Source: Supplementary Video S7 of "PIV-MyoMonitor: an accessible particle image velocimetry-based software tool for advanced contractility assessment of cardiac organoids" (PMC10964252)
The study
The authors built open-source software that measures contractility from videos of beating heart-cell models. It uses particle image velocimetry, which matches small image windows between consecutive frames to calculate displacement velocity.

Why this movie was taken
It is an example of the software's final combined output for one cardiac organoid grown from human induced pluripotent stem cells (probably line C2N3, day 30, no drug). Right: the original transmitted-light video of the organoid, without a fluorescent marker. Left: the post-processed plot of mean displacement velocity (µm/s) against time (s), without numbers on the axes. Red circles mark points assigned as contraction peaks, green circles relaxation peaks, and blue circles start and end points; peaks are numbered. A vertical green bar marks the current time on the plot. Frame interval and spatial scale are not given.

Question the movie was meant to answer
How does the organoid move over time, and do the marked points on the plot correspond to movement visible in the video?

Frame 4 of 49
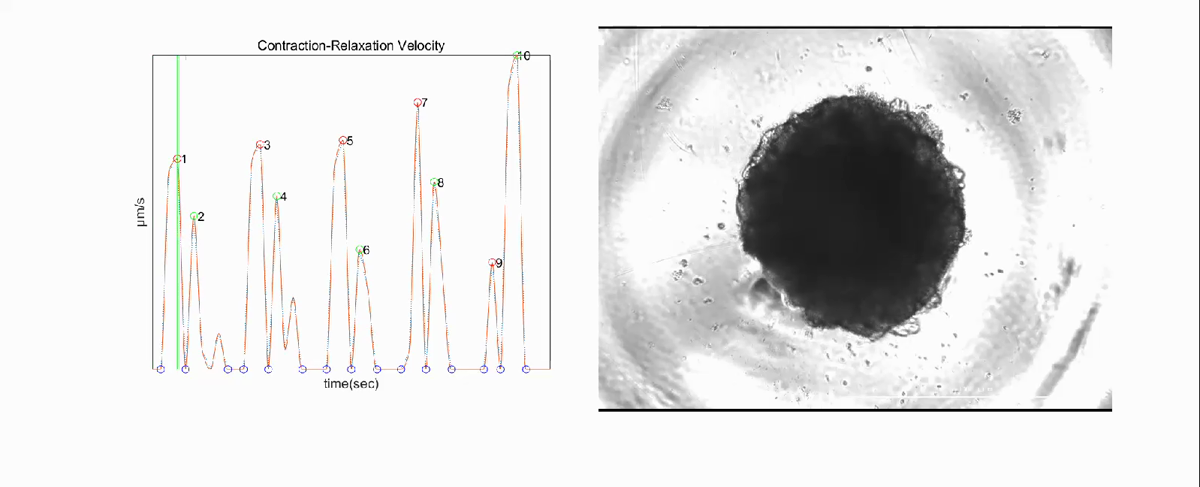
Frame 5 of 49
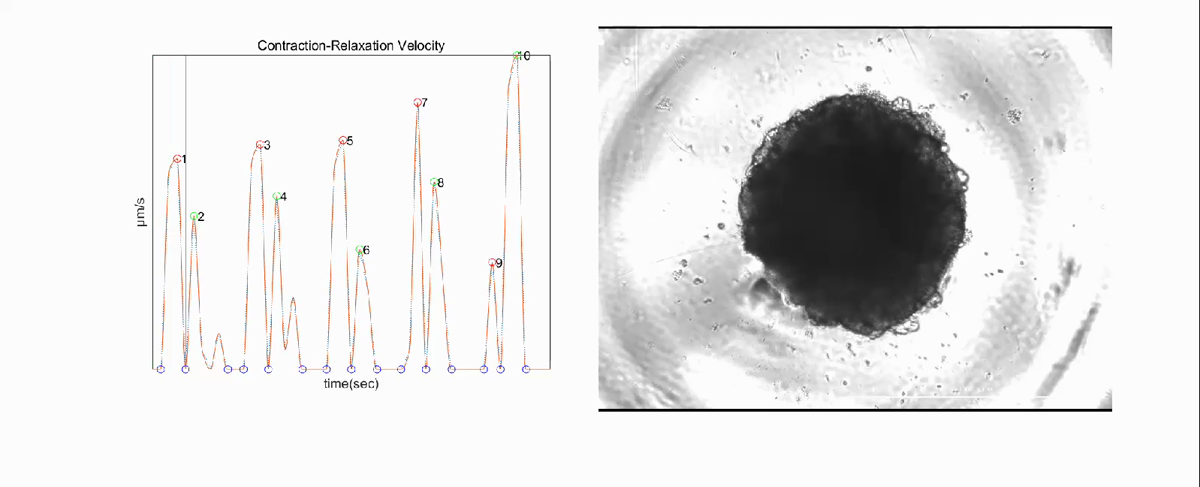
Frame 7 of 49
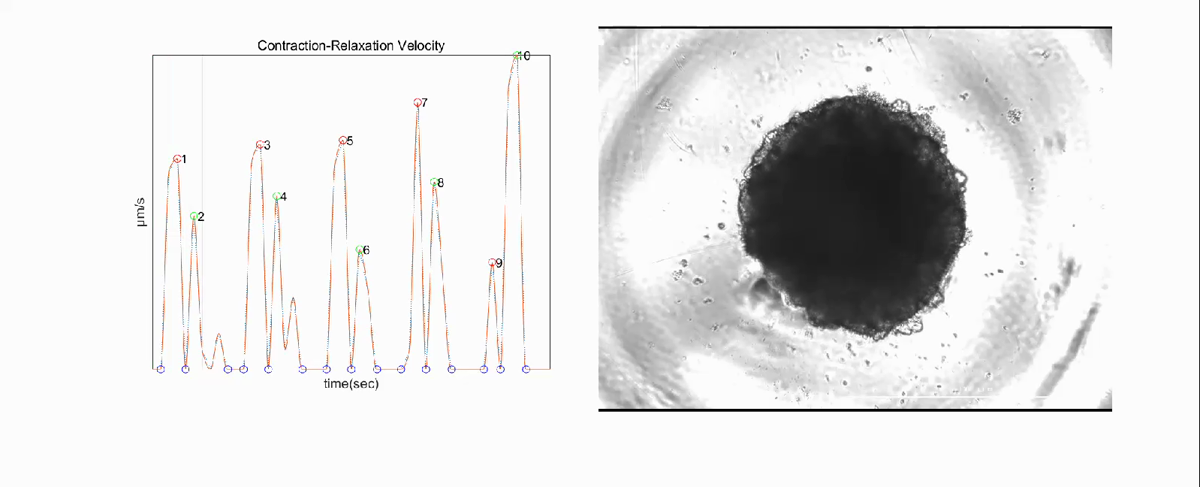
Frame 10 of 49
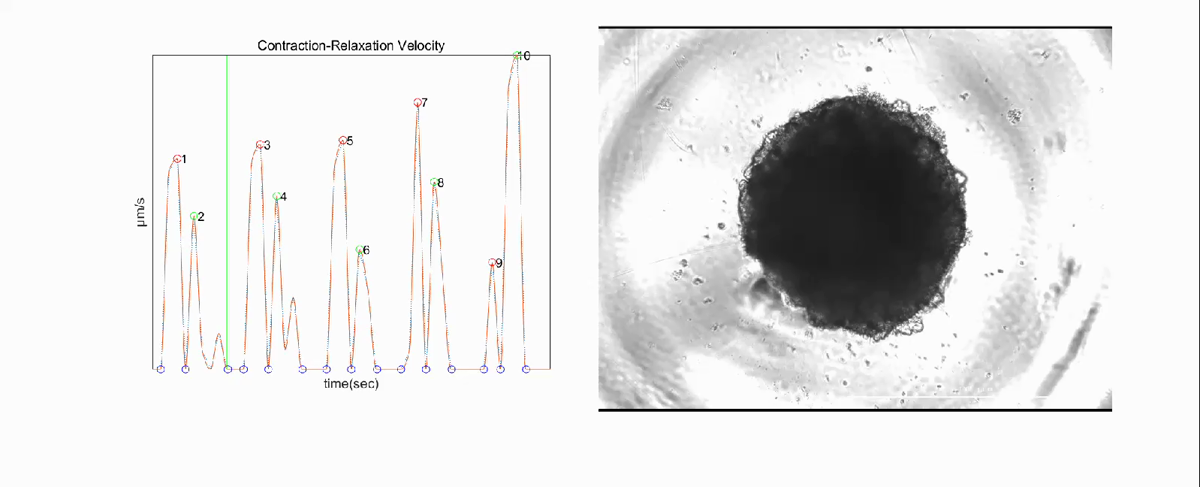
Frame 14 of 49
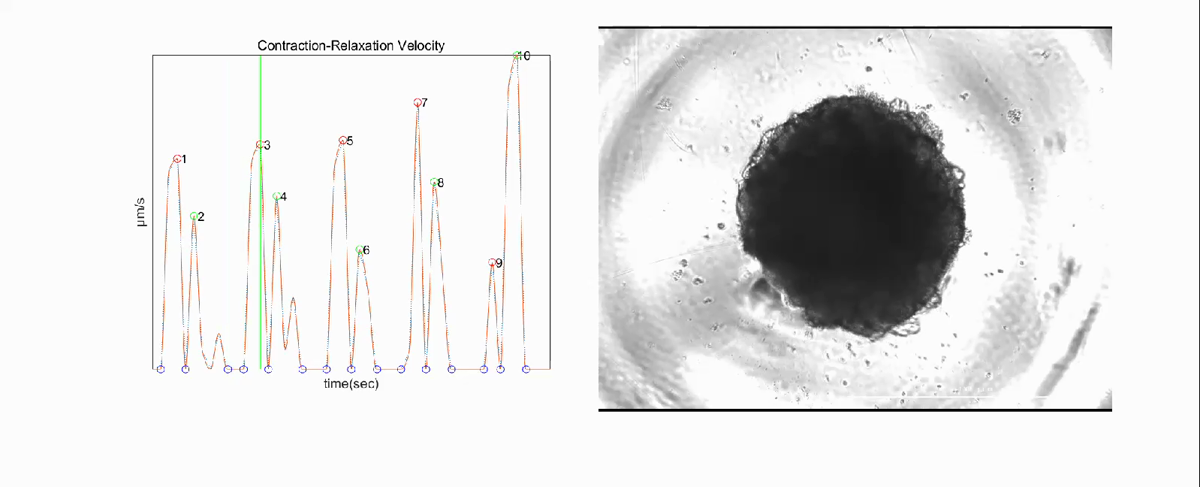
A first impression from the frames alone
The zero that separates contraction from relaxation coincides with a repeated image in every beat. At frames 5-6, 15-16, 25-26, 34-35 and 43-44 the organoid image appears unchanged while it is displaced, and each pair lines up with a plotted zero marked as the end of contraction. In beat five the tissue keeps contracting after this zero (frame 45), so the zero is not a mechanical turning point there. The five repeats are about 9-10 frames apart, nearly the beat period, so a repeat can fall at almost the same beat phase each time and imitate a short systolic hold. The two-lobed shape of each beat, and any contraction or relaxation duration taken from it, may therefore partly come from the frame sampling. The causal link is inference, because the original timestamps are not given.

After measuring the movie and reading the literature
Repeated video frames create false pauses in beats
In this heart-organoid recording, the zero-movement point that the software marks between contraction and relaxation falls on two practically identical video frames in 5 of 5 plotted beats, and a longer copy shows such pairs at different stages of different beats, so they are best read as repeated frames and not as moments when the tissue stopped.

A beating organoid should shorten, slow and recoil, and the software takes the low point between two movements as the end of contraction. In 5 of 5 plotted beats that point is the velocity between two practically identical images. The original recording and its timestamps were not available, nor was fast film, so the decisive checks could not be run.

The rim moves 1.1-1.9 px per frame on either side, but only 0.002-0.007 px across pairs 5-6, 15-16, 25-26, 34-35 and 43-44. Plot zeros match these pairs. The pre-annotation trace and velocity heatmap of the same recording are near empty there too, so the stillness was in the analysed video.

Is it a real hold? A longer copy with nine full beats gives the best test. The organoid follows a looped path, and a hold should come at one place on it. Instead, still pairs lie late in beats 1-3, midway in 4 and 9, early in 5, 6 and 8, and in recoil in 7 and 9. Beats 6 and 8 cross the late position without stopping. Still steps recur about every three frames, more regularly than shuffles (0 of 20,000; strict repeats alone p=0.017), but without a proven fixed period (p=0.10).

Some evidence is weaker. Removing strict repeats removes 6 of 10 internal zeros. The other four are near-repeats in this re-encoded copy; three are much tighter in the main file, where, however, resting pairs are nearly as similar. Removing all still pairs removes 10 of 10 zeros, but that is partly circular.

Beat five shows the consequence: displacement rises from 1.19 to 1.89 px after the marked end of contraction, and the peak labelled relaxation includes it.

The first reader's interpretation is supported for this recording, with a correction: repeats are about three frames apart, not one beat. A recorder writing faster than the camera delivered is a likely but untested cause. The input also appears compressed, with refreshes every nine frames in the main file; two small late bumps coincide with these, two others do not.

The paper draws the dip and treats agreement among programs as sound timing, but they share one input. Its frame-rate test used even thinning. Two of two other organoid videos contain in-beat repeats, yet several of their low points are not repeats, so I do not extend the claim to them.

The nearest paper opened advises >70 frames/s. This is an artefact, useful as a warning.

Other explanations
1. True brief hold near full shortening (about 5%): predicts a still pair at one mechanical stage. Against: the stage differs among 9 beats, and 2 of 9 (6, 8) cross the late position without stopping. For: beats 1-3 do share a stage, and the sampling is coarse.
2. Compression freezing movement (about 4% as sole cause of the zeros): the input appears inter-frame compressed; the five largest background jumps in the main file are exactly pairs 9, 18, 27, 36 and 45, without a matching jump in the plot title, and Video8 has its least-identical pairs mostly at the matching positions. Against: neighbouring 1-2 px steps are encoded, and freezing would not choose about one pair in three. Video8's largest background changes did not isolate this nine-frame comb, so that part rests on pixel identity. Two small late bumps (frames 9, 18) fall on refreshes; two others in the raw trace (near 38 and 47) do not, and each follows a still pair.
3. Final-movie encoding only, with distinct original frames (<2%): the pre-annotation plot and the heatmap are near zero at the same pairs, and a dip is drawn for all four programs in Fig. 2B-E.
4. Thresholding or smoothing in the software (<2%): the images themselves do not move. It may flatten a small residual to exactly zero.

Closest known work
Nearest opened: PMC5805275 (MUSCLEMOTION; frame-rate passages). It recommends >70 frames/s for correct sampling of the upstroke. Same: timing depends on sampling. Differs: no repeated frames or false zeros in the passages returned. What is left as new: repeats, not merely slow sampling, place the marked zero in this recording. 
PMC3984432 (opened, passages): one TTL pulse per frame synchronises images with patch-clamp data; no repeats in the passage returned. 
PMC10799933 (search opening only): compares motion software on cells and cardioids; not opened. 
PMC13558592 (search opening only): frame duplication as a video-forgery problem; shows repeated-frame detection is a known video task; not opened. 
Three searches aimed at this fault found no report of it in cardiac motion; this is a limited search of titles and abstracts.

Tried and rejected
Fixed repeat period: best 2.54 frames for strict repeats, p=0.10, rejected; the looser set gave 2.86, p=0.02. Gap regularity used instead. The <0.03 px cut-off includes a few quiet resting pairs that are not repeats (Video8 10 and 69), so 31 of 92 is approximate. Area and radial shortening were too small to time the turn: summed strain 0.1 to -0.2% against 1-2 px of shift and up to about 0.3 degree rotation; the movement is largely sway plus small shape change, so 'contraction' is the software's label. Colour reading of Video6 has a constant offset of about 15, so only the excess was used. Video15's first frames are low in contrast and were not counted. The idea that Video15's several lobes per beat come mostly from tight repeats was not supported.

